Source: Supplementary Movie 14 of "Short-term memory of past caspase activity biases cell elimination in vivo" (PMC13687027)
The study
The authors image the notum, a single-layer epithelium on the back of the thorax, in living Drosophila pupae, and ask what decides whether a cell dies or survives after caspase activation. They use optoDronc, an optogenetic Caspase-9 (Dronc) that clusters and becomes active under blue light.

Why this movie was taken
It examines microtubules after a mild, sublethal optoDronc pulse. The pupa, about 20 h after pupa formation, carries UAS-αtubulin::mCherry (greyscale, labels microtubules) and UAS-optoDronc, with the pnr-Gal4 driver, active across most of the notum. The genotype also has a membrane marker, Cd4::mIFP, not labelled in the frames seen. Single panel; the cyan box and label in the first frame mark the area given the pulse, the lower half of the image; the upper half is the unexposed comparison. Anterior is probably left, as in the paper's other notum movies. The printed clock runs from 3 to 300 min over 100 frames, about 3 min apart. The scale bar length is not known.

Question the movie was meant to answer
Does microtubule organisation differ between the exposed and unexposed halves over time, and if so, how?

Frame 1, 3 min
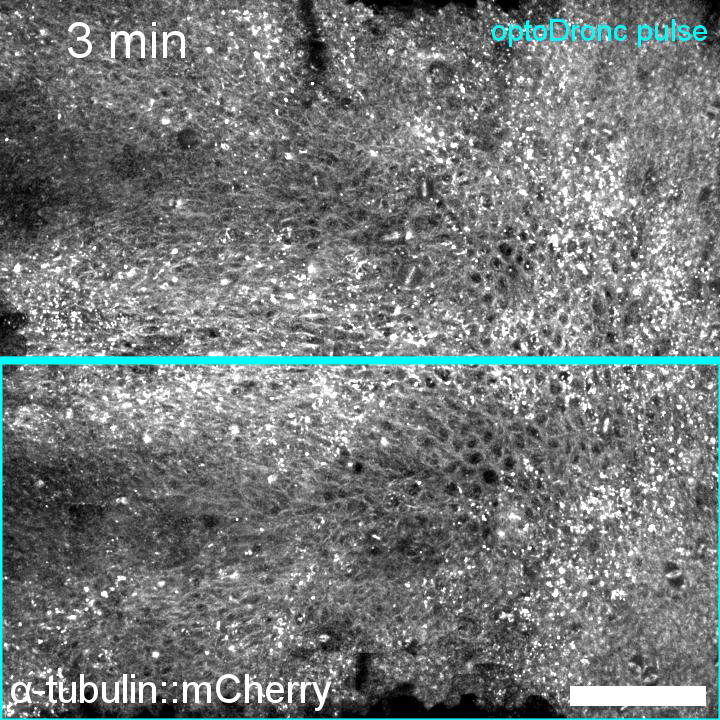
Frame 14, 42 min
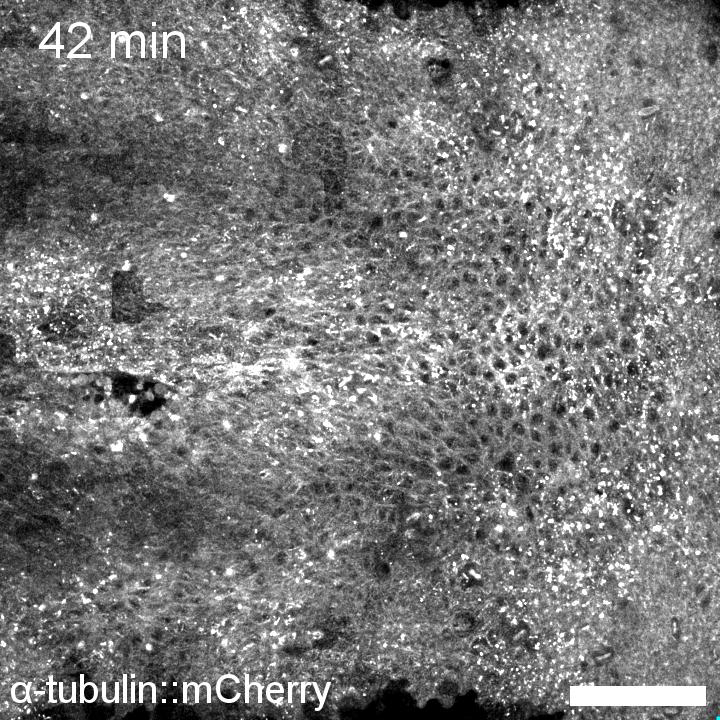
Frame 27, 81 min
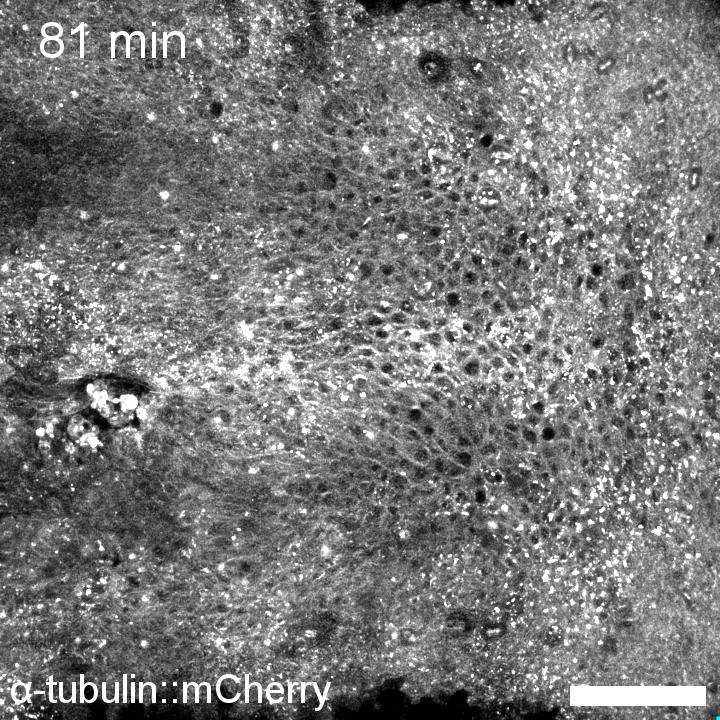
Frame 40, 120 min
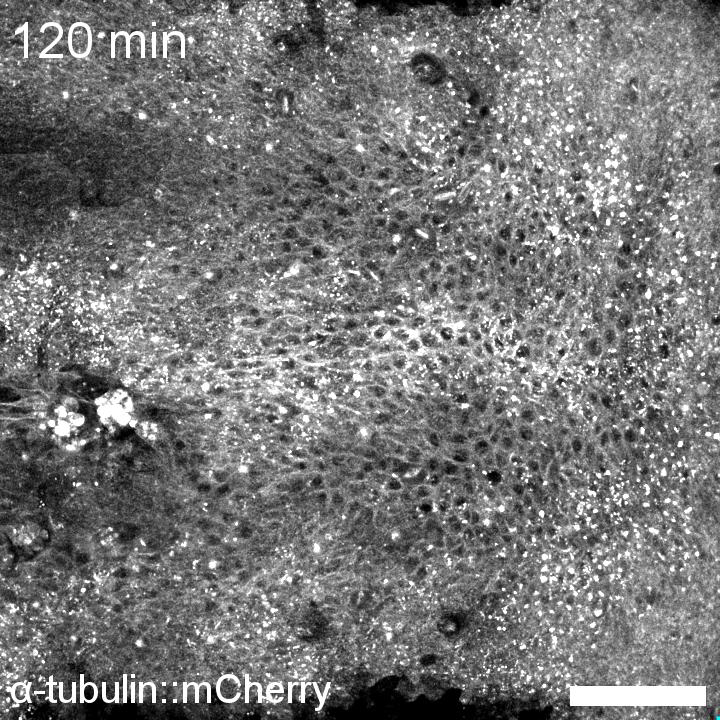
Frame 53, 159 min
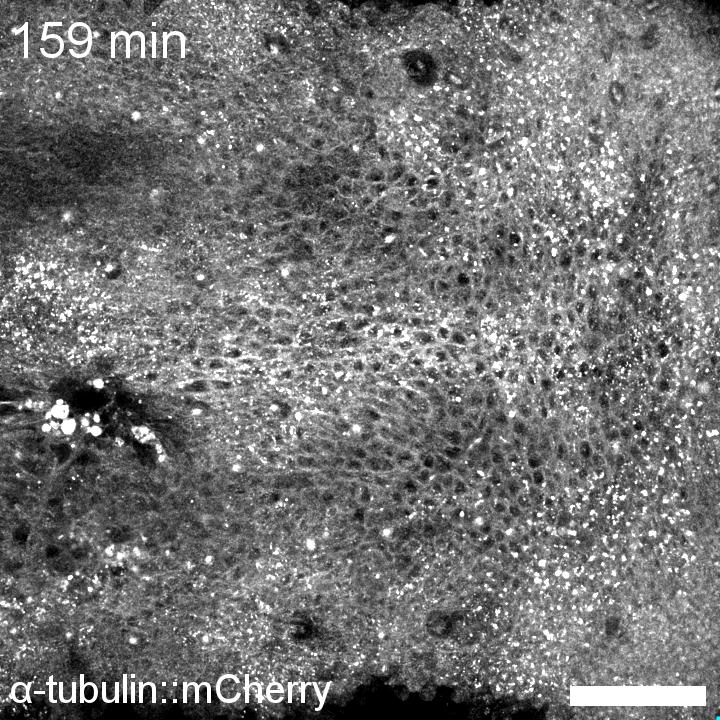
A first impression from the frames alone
A gap with rounded tubulin-bright bodies opens at one site, in the exposed half only. Frames: the mesh is continuous at 27 min. By 36 min a dark gap holds several rounded bodies, and it enlarges to about 66 min. The mirrored unexposed site never does this. Known: the notum midline is prone to developmental cell death, and clustered death can threaten sheet integrity. Inference: a pulse that most cells survive may be lethal where cells already sit near the caspase threshold, so neighbours die together faster than survivors can seal. The gap hugs the illumination border, where the dose should be lower or scattered, so intrinsic sensitivity may matter more than dose. One site in one pupa cannot show cause.

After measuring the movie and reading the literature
One lasting midline gap after mild caspase pulse
In one fly pupa, about half an hour after a mild, supposedly sublethal pulse of an engineered cell-death enzyme, one spot on the midline of the back showed rounded debris and a dark gap that remained until the movie ended, probably from a local cluster of cell deaths, but neither the cause nor a true opening of the tissue could be tested.

Three tests that the interpretation needs could not be made: there is no death reporter, no junction channel or raw stack, and no swapped-side or unlit sibling. Replication came out against a regular effect. Of five mild-pulse panels whose pulse covered the midline, none shows a lasting gap, including Movie 16, which has nearly the same pulse geometry (7-16 frames each).

The observation itself holds in this one pupa. In the anterior midline, just inside the pulsed half, the microtubule mesh is continuous until 27 min apart from one dark cell-sized spot. An opening appears at 30 min and holds rounded bodies by 33-36 min; at 48 min it spans about 35 x 20 um. Its dark area exceeds the worst value before onset in 19 of 19 measured frames from frame 13, and the unexposed box never exceeds 597 pixels. It dips at about 80-100 min, when bright debris fills it, then grows to 6,000-8,500 pixels and remains at 300 min. A second, smaller debris site lies at the left edge of the exposed half, so the first reader's single site was too narrow. Some measures do not help: projection tiles give a false 827 pixels before onset, and the count of bright bodies rises only from about 45 min.

The likeliest start is a cluster of dying cells (about 0.7). Timing and fragmentation fit, and the paper finds that most extra deaths follow a mild pulse within 90 min and concentrate at the midline and the edges. In Movie 6, one panel, a row of adjacent midline cells is marked dying, the sheet blurs, then closes as a rosette. That supports clustered death but speaks against lasting openings. Causation by the pulse is inference (about 0.55).

Whether the sheet was open is undecided (about 0.5). The projection chooses depth tile by tile. In Movie 13 it drops for single frames to a dark level with bright bodies under intact epithelium, and square tiles surround the present gap. Yet this gap grows progressively, has a curved rim, and none of 61 viewed post-onset frames, of 91, returns to mesh. Late dark objects with bright inclusions resemble phagocytes; that is from shape only.

The authors cite the movie for unchanged microtubules. Supplementary Fig. 5F shows the gap, unmarked, at 60 and 90 min. PMC11472926 states that induced deaths open transient gaps in this tissue, citing Valon 2021, which I could not open. What is left as new is the duration, in one animal. The membrane channel of the raw stack would decide whether the tissue was open; pupae with the exposed side swapped, and unlit siblings, would test the cause.

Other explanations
1. Deaths or debris under a closed sheet, with the local projection dropping to a sub-epithelial plane (about 0.4 as the reason for the dark area, compatible with deaths). For: Movie 13 frames 36, 46, 50, 51 show a dark plane with bright bodies, while frames 42, 49, 56 show intact mesh over the same place; debris flickers in Movie 4; bright cluster suddenly in Movie 16 frames 71-72; tile edges here; the Methods select planes by intensity or variance. Against: progressive growth, curved rim, no return to mesh in 61 of 61 viewed post-onset frames. 2. A weak, late-fusing or injured midline, or light damage, unrelated to optoDronc (about 0.2). For: one pupa, 0 of 5 comparable panels. Against: intact for 27 min. 3. Spontaneous midline death (about 0.1). Against: no-light panel of Movie 3 shows scattered deaths, no gap (n = 1). 4. Bleaching or duplicated frames: rejected; unexposed mean stays 118-136, exposed falls from 118 to 72; no duplicates.

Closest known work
PMC11472926 (opened) is the nearest opened: clustered apoptosis of larval epidermal cells in the abdomen without visible sealing defect; it states that artificially induced deaths in the pupal thorax form transient gaps, citing Valon et al. 2021 (not opened, not found by search). Same: induced neighbouring deaths linked to gaps in the notum. Left as new: only that one gap after a mild pulse stayed dark for about 4.5 h, n = 1. PMC13687027 (source, opened): midline hotspot of induced deaths, gap shown but not described. PMC9233712 (opened): optoDronc depletes microtubules in extruding notum cells; no lasting gap in the passages read. PMC5742343 (apoptotic cell clearance): search result only, a check.

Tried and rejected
Duplicate frames and bleaching rejected. Search for a return to mesh, which the same viewing does find in Movie 13: none in 61 of 91 post-onset frames here. Bright-body count as an onset marker failed. Dark-area threshold fails as an onset marker because tiles give 827 px at frame 6. Not run, call limit reached: all 91 post-onset frames at crop scale, every frame of the comparison panels, and a tile-edge measurement. Not possible here: Cd4::mIFP channel, raw stack.

